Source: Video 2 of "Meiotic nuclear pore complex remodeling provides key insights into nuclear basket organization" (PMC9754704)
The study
The authors film fluorescently tagged nuclear pore proteins (nucleoporins) in living budding yeast, Saccharomyces cerevisiae (SK1 background), as cells go through the two meiotic divisions and form gametes. They compare proteins from different parts of the pore complex.

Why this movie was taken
It is part of the basic description of where each nucleoporin is during meiosis. The strain (UB15305) carries Nup2-GFP, a protein of the nuclear basket (the part of the pore complex facing the nuclear interior), and Htb1-mCherry, a histone that marks chromatin. No mutation or drug treatment is mentioned for this movie. Cells are in sporulation medium in a microfluidic plate at 30 °C. Left: merge, apparently Nup2-GFP in green and Htb1-mCherry in magenta. Right: one channel in grey, apparently Nup2-GFP; the caption does not state the colours or layout. Widefield maximum projections over 8 µm, one image every 5 min, played at 4 frames per second; no clock is printed. Scale bar 2 µm.

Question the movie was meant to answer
Where is Nup2 relative to the chromatin as the cell goes through meiosis, and does its distribution change over time?

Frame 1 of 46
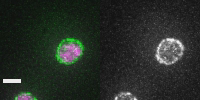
This budding yeast cell still has one undivided nucleus, so it has not yet separated its chromosomes in meiosis I and is probably in prophase I, when homologues pair and recombine. Htb1-marked chromatin fills most of the nucleus as a single uneven mass. Its poorer patch to one side could be the nucleolus, though nothing here labels it. Nup2 outlines the nucleus as a beaded rim about 3 µm across, as expected for pore complexes set all around the envelope. The fainter dots over the chromatin are probably pores on the upper and lower surfaces, flattened into view by the projection, so they need not be Nup2 inside the nucleus. A second nucleus, partly in view, has the same arrangement.

Nuclear pore complexes carry traffic between cytoplasm and nucleus. Nup2 sits on their inner face, where, from other work, it binds Nup60, helps recycle importin-α and can contact chromatin; it is also more mobile than the core scaffold. Yeast divides its chromosomes inside a persisting envelope, twice in meiosis, then packages four nuclei into spores. The movie therefore tests whether Nup2 stays with the pores throughout, or leaves them and meets the chromatin at some stage. For now, it is mainly at the nuclear periphery.

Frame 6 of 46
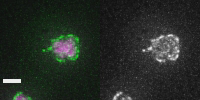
The nucleus is being pulled about while still undivided: over 25 minutes its round envelope becomes angular and sends out narrow projections that carry Nup2. These point in a different direction in each of the last three images, so no division axis is being set up. This could be prophase I. From other work, telomeres attached through the envelope by Mps3, Ndj1 and Csm4 are moved along actin by Myo2, deforming the nucleus and sometimes drawing out long membrane tubes with or without a chromosome; single pulls last only seconds (PMC8656277), so images five minutes apart sample the shapes but cannot time the pulls. An early spindle pushing on the envelope is less likely, because it should hold one axis.

Htb1 stays in one mass and is not visible in the present projection, though a thin thread of chromatin could be too dim to see. Nup2 still marks the distorted rim and the projection, with the outermost dot probably on a thin tether. So the pores probably move with the membrane, and Nup2 shows no general release from the periphery.

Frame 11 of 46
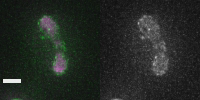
The cell has carried out most of anaphase I. Over the last ten minutes its round nucleus lengthened into a rod, then a dumbbell about 6.5 µm long, as the spindle drove the two Htb1 masses apart. These are homologues separating, if this is the first division. Some Htb1 and beaded Nup2 still lie in the neck, so the daughters are not clearly separate.

Before that, the Nup2-bearing projection persisted or re-formed on the same side for about 20 minutes and grew into a thin, branched tube without visible Htb1, ending in a faint loop as the nucleus began to elongate. That is far longer than a single telomere pull and lies close to division, so prophase chromosome movement may not be its cause.

Nup2 changes abruptly with elongation: its crisp rim fades, leaving a dimmer, more even signal over the chromatin and some peripheral dots; the contrast of its beads falls by about a quarter. Stretching alone is an unlikely cause, because in the same study's movie of the transmembrane pore protein Pom34 the beads keep their contrast through the same stage. So part of Nup2 has probably left the pores for the nucleoplasm or chromatin, perhaps through cell-cycle kinase activity. Projection cannot tell those two places apart.

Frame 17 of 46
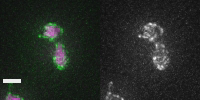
Nup2 returns to the nuclear periphery within about five minutes, forming a crisp beaded rim around both daughter chromatin masses while they are still joined by a long, curved neck of envelope. Because the nucleus is still stretched when the rim returns, dilution of pores cannot explain the earlier fading; a brief, reversible release of Nup2 can. Falling Cdk activity or phosphatase action at anaphase I exit could let it rebind, but this is a guess.

The neck carries Nup2 dots but no detectable Htb1, so pores appear to remain in the membrane linking the segregated chromosomes. It shrinks as the two lobes draw closer, consistent with disassembly of the meiosis I spindle. A gap in Nup2 is now visible, but from other work the envelope stays continuous until it divides into gamete nuclei after meiosis II (PMC6711709), so a thin connection probably persists. One lobe keeps a Nup2-tipped side projection for at least 15 minutes, while the other has just lengthened. Neither has divided its chromatin again.

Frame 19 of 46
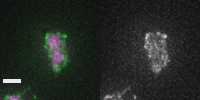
The two lobes of the dividing nucleus have moved together until they share one outline, but neither has begun to separate its chromatin again, so the cell is probably between the divisions or preparing for meiosis II. The Htb1 masses remain distinguishable end to end inside it. Since from other work the envelope never fully divides at meiosis I (PMC6711709), this is more likely a shortened, still continuous nucleus than two nuclei fusing, though overlap in projection also adds to the effect. Loss of the meiosis I spindle would let the lobes approach, and cytoplasmic forces may also move them.

The envelope is still being deformed, with Nup2-bearing corners and knobs that hold little Htb1 and change within five minutes. Nup2 remains largely peripheral, but its rim has softened within five minutes, with bead contrast down by about a fifth and more signal over the chromatin. Overlapping surfaces could account for this. Pom34 beads, in the same study, did not soften when the lobes came together, so it may instead be the beginning of a second release.

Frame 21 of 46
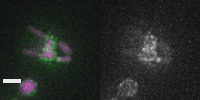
The cell has started anaphase II: chromatin is being sent outward from both lobes, which supports reading the earlier division as meiosis I. Two clear Htb1 arms emerged within five minutes, and five minutes later four were visible, in opposed pairs and up to about 2 µm long, as expected if two spindles are separating sister chromatids. Much Htb1 remains in the centre, so segregation is incomplete.

Nup2 does not follow the chromatin as a beaded rim this time. Its bright dots stay around the central mass, including one at the base of an arm, while the arms carry only faint, diffuse signal. From other work, core pores are left out of the forming gamete nuclei and stay in a central envelope compartment that is later destroyed, and basket proteins are also outside briefly (PMC6711709). The dots probably mark such pores. The haze on the arms is probably Nup2 freed from pores and entering them: it stands clearly above its surroundings, whereas the same study's Pom34 arms stay close to theirs.

A neighbouring nucleus, partly in view, lengthened into a rod reaching out of the field and its Nup2 rim became dim and even, much as in this cell's anaphase I.

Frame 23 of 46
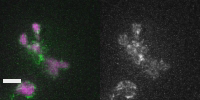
The cell is gathering its chromatin into four gamete-nucleus lobes, and Nup2 is now reaching them. Over ten minutes the Htb1 arms on one side shortened into two compact, separate masses, while the opposite pair remains blurred together. Central Htb1 has shrunk to a small remnant, with a thin trail to one mass, so segregation is nearly complete but not finished.

Nup2 rose over the lobes in step with this: a weak signal, then a partial outline of both compact masses, with a brighter patch at the base of one. The brightest Nup2 stays behind, partly in a curl almost free of Htb1, which probably marks pores in the excluded envelope. Nup2 therefore divides between two places. Because basket proteins can leave the core, some Nup2 probably detaches and binds the new nuclei, perhaps through chromatin or importins. Whole pores entering with the membrane are a weaker explanation, since the core protein Pom34, in its own movie, is almost confined to the centre at the equivalent stage.

The neighbouring nucleus has regained a beaded Nup2 rim within about ten minutes of its even phase. Its chromatin covers about half the area of this cell's undivided nucleus and Nup2 dots trail from it, so it is probably one product of a meiosis I division.

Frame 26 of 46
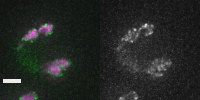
The cell has completed the separation of its chromatin into four gamete nuclei, and Nup2 is now concentrated on them. The central Htb1 remnant thinned into a strand within ten minutes and was gone five minutes later, apart from a faint tail on one nucleus. This fits late-segregating chromatin being drawn in, possibly rDNA. Loss of it is less likely, since in young cells gamete nuclei keep all their rDNA and histone-bound chromatin (PMC6711709), though this cell's age is unknown. The opposite pair still overlaps, but two masses can be made out.

Nup2 first softened in the centre, then formed beads on the lobes. Now it gives a crisp, dotted rim on the better-resolved pair and dots over the other, while the central compartment holds only dim haze. The brightest Nup2 therefore no longer stays behind, as it did earlier. Gain on the nuclei alongside loss from the centre suggests release from excluded pores and rebinding at the new envelopes, a second detachment and return like that in meiosis I. From other work, basket proteins return to the nascent nuclei within about 30 minutes while most core pore proteins stay outside (PMC6711709), so wholesale entry of the old pores is unlikely. New synthesis with central degradation could still contribute. The haze may be Nup2 left in the discarded compartment.

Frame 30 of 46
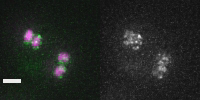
The cell has moved from separating chromatin to rounding up four gamete nuclei. The last chromatin tail was drawn in within five minutes, and five minutes later all four Htb1 masses could be told apart, each compact and about 1 to 1.5 µm across. Both pairs then swung to new orientations while staying on opposite sides of the cell. This fits loss of the meiosis II spindles and probably closure of prospore membranes around each nucleus, which are not labelled here.

Nup2 stays with all four nuclei as uneven beads and partial rims. The bright patches shift every five minutes, so they probably reflect nuclei turning in the projection rather than a stable cap, and I see no further release.

The haze beside the nuclei fades steadily without forming a beaded rim. This suggests little Nup2 remains on excluded pores, but not that those pores are gone. Its broad spread makes my placing it in the discarded compartment less certain; it could be cytoplasmic Nup2 being imported, degraded or bleached.

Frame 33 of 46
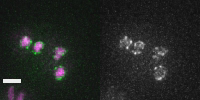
The four gamete nuclei have become separate, each with its own pore-bearing envelope. One pair parted within five minutes; the other stayed in contact for about ten, then also moved apart, so any remaining link must be too thin or too poor in Nup2 to see. Nup2 now draws a beaded ring about 1.5 µm across around the best-resolved nuclei, which strengthens the case that it is back at the periphery rather than spread over chromatin. One nucleus became bilobed in the last five minutes while its sisters stayed compact. This is probably the envelope being deformed as spores take shape, since no further division follows meiosis II.

The haze between the pairs has sunk to the cell's general background without leaving beads, so little Nup2 persists on excluded pores. Uptake, degradation and bleaching still cannot be told apart.

In the neighbouring cell, partly in view, two elongated Htb1 masses lie side by side with only diffuse Nup2. They appear about an hour after its apparent anaphase I, close to the spacing of the two divisions in the cell followed here. This is probably meiosis II with Nup2 released, though poor focus could also hide a rim.

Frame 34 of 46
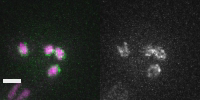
The four gamete nuclei are now moving independently of their original pairs. If nearest positions identify them, one nucleus left its partner and crossed about 1.4 µm in five minutes to lie against a nucleus of the other pair, while two others moved less than 1 µm and one hardly at all. Such free movement supports complete separation; the new contact is probably just neighbours touching or overlapping in projection. Forming spores may be rearranging, or the whole cell may have rolled. The bilobed nucleus is a single compact oval again, so its shape was a brief deformation or a projection effect.

Nup2 stays on all four nuclei through this movement. Its coverage is uneven, with an open cup on the isolated nucleus and a bright side on another, but the patches have changed too often to be a stable cap.

In the neighbouring cell, two parallel Htb1 rods are now better seen, with fairly clear edges, while Nup2 remains a haze around them. This makes poor focus less likely and favours Nup2 release around anaphase II, though the cell is still cropped.

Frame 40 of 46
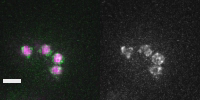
The four gamete nuclei have settled into a maintained state in which each keeps its own Nup2-bearing envelope, with no further division or general release over 30 minutes. Their Htb1 masses stay compact, and beaded Nup2 surrounds them while its brightest spots keep changing. One nucleus swung toward the pair it had lain apart from, and centre-to-centre spacing to its nearest neighbour fell from about 2.3 to 1.2 µm over the last 20 minutes. This is probably spores packing together, or the cell rolling, rather than fusion, since separate rims remain.

The neighbouring cell is more informative. Its Nup2 was still haze around the rods, became patchy as they shortened, then formed a beaded ring around the clearer mass, all within ten minutes. This strengthens the case for a reversible release, before that cell left view. Anaphase II is the better reading of its stage: the rods lay side by side and parallel, as sister sets from two spindles do in the cell followed here, whereas anaphase I masses lie end to end along one spindle. It also comes about an hour after that cell's apparent anaphase I.

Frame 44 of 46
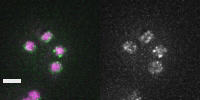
The four gamete nuclei have spread into an open tetrad, each keeping its own Nup2-bearing envelope, so they look like separate units settling into place. The closest pair, about 1.3 µm apart centre to centre, opened to about 1.8 µm within ten minutes and stayed there, and the next gap widened more gradually from about 1.7 to 2.1 µm. This reverses the approach I put down to spores packing together, so that was not lasting packing. Growing spore walls could be pushing the nuclei apart, but walls are unlabelled and the cell rolling could also open the arrangement in projection.

One nucleus changed from a flattened to a rounder outline of about 1.5 µm, either by relaxing or by turning. Its bright Nup2 cap lasted for one image, and brightest beads elsewhere also shifted, so Nup2 remains bound around the nuclei with no sign of another general release.

A neighbouring cell, partly in view, has two adjoining Htb1 masses with Nup2 beads on the clearer one, but I cannot confirm it is the cell followed earlier.

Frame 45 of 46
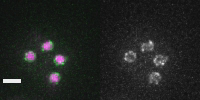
The tetrad is holding its state: each of the four gamete nuclei keeps compact Htb1 chromatin inside its own Nup2-bearing envelope, about an hour after they became separate. All four shifted together by about 1 µm, reversing an equal shift in the image before, and the neighbouring cell left view again, so the field moved and the nuclei did not migrate. Relative to one another most barely moved. Only the closest pair parted, from about 1.8 to 2.1 µm. One interval is too short to show whether spore growth is pushing them apart.

Nup2 on one nucleus now reads as a beaded ring with a dim centre around the chromatin, where five minutes earlier its dots lay across the nucleus. The other three show rearranged beads. Turning of the nuclei or a small focus change probably explains this better than new binding. The clear ring supports Nup2 being mainly at the periphery, presumably on pores, and no renewed release is visible.

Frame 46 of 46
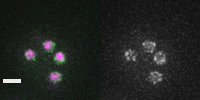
The tetrad ends the movie in the same maintained state: four separate gamete nuclei, each with compact Htb1 chromatin and beaded Nup2 around it. The pair that had been parting widened slightly again, from about 2.1 to 2.3 µm, while one of those two nuclei drew nearer its other neighbour, from about 2.05 to 1.8 µm. The nuclei are therefore jostling or tilting in projection. The one slowly widening gap does not contradict a push from growing spore walls, but a general outward push would not bring others together.

The Nup2 ring seen five minutes ago has broken into separate dots over its nucleus, while a neighbour now shows the clearer ring. Such swapping fits a sparse set of Nup2-bearing pores on turning nuclei better than release and rebinding.

Across the movie, Nup2 is mainly peripheral, with a brief dispersal in meiosis I and a second redistribution in meiosis II that ends on all four gamete nuclei. Detachment from pores left behind is the better supported route for the second, because core pore proteins, in the same study's Pom34 movie and in earlier work (PMC6711709), mostly stay outside. Filming Nup2 and a core nucleoporin in one cell shows it most directly.

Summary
Yeast keeps one continuous nuclear envelope through both meiotic divisions, dividing it only after the second (PMC6711709), so its pores must be shared out, rebuilt or discarded as the chromosomes separate. At the start, Nup2 rims one undivided nucleus, which by 25 min is drawn into projections that carry Nup2; one side keeps a growing tube until anaphase I. At 45–50 min anaphase I stretches the nucleus and Nup2 fades from its rim into a more even signal; a crisp rim returns around both chromatin masses about five minutes later. The two lobes draw together by 90 min. Anaphase II begins at about 95 min; by 100 min chromatin leaves in four arms, with the brightest Nup2 around the central remnant and a faint signal already in the arms. By 125 min Nup2 is in beads on the four gamete nuclei and the centre is only haze. The nuclei separate by about 160 min and keep Nup2 until 225 min. Reversible release and rebinding is the best supported reading. In the same study's movies Nup60, through which Nup2 is held at the envelope (PMC9071577), also loses its beads in anaphase I, but a Nup60 phosphomutant keeps them, so phosphorylation probably drives that release; this movie does not show the mechanism.

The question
Largely answered. Nup2 mainly surrounds the chromatin (frames 1, 17 and 33–46), and its distribution changes twice. It briefly becomes diffuse during anaphase I (frames 10–11), then returns to both chromatin masses (frame 12). In meiosis II it is first brightest around the centre (frame 21), then divided between centre and lobes (frame 23), and finally on all four nuclei (frame 26). A neighbouring cell, partly in view, probably repeats both: its rim evens out and returns (frames 20–23), and about an hour later haze around paired rods becomes a ring (frames 33–37). Pom34, a core pore protein in another movie of the study, keeps its beads in anaphase I and stays mostly in the centre in anaphase II, so stretching or wholesale entry of pores does not explain Nup2's behaviour. Projection and five-minute intervals cannot separate nucleoplasmic from chromatin-bound Nup2.

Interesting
1. Pore-bearing projections are not confined to prophase. One tube lasts about 20 min up to anaphase I (frames 6–10), and Nup2-tipped knobs with little chromatin return between the divisions (frames 14–19). Telomere pulls last seconds (PMC8656277), so another cytoskeletal force may hold the envelope. I am fairly sure of the shapes, not the cause. Test: image faster with a membrane marker, and disrupt actin or microtubules.

2. Some chromatin leaves the centre late, as a strand or tail (frames 23–26). It could be rDNA separating last; loss is less likely because young gametes keep all histone-bound chromatin (PMC6711709). Moderate confidence in delayed segregation, low in its identity. Test: tag the rDNA array and a nucleolar protein.

3. Nup2 forms beads on the gamete nuclei 25–30 min after anaphase II begins (frames 25–26), when Pom34 in its own movie is still mostly in the centre. Nup2 may bind a few inherited pores, or mark sites where new ones form. Low confidence, because these are different cells. Test: follow Nup2 with a core nucleoporin in one cell, and locate pores by electron tomography. The lower Nup2 brightness at the end needs no special cause: the undivided nucleus already dims by nearly a fifth in 40 min, as bleaching would do.

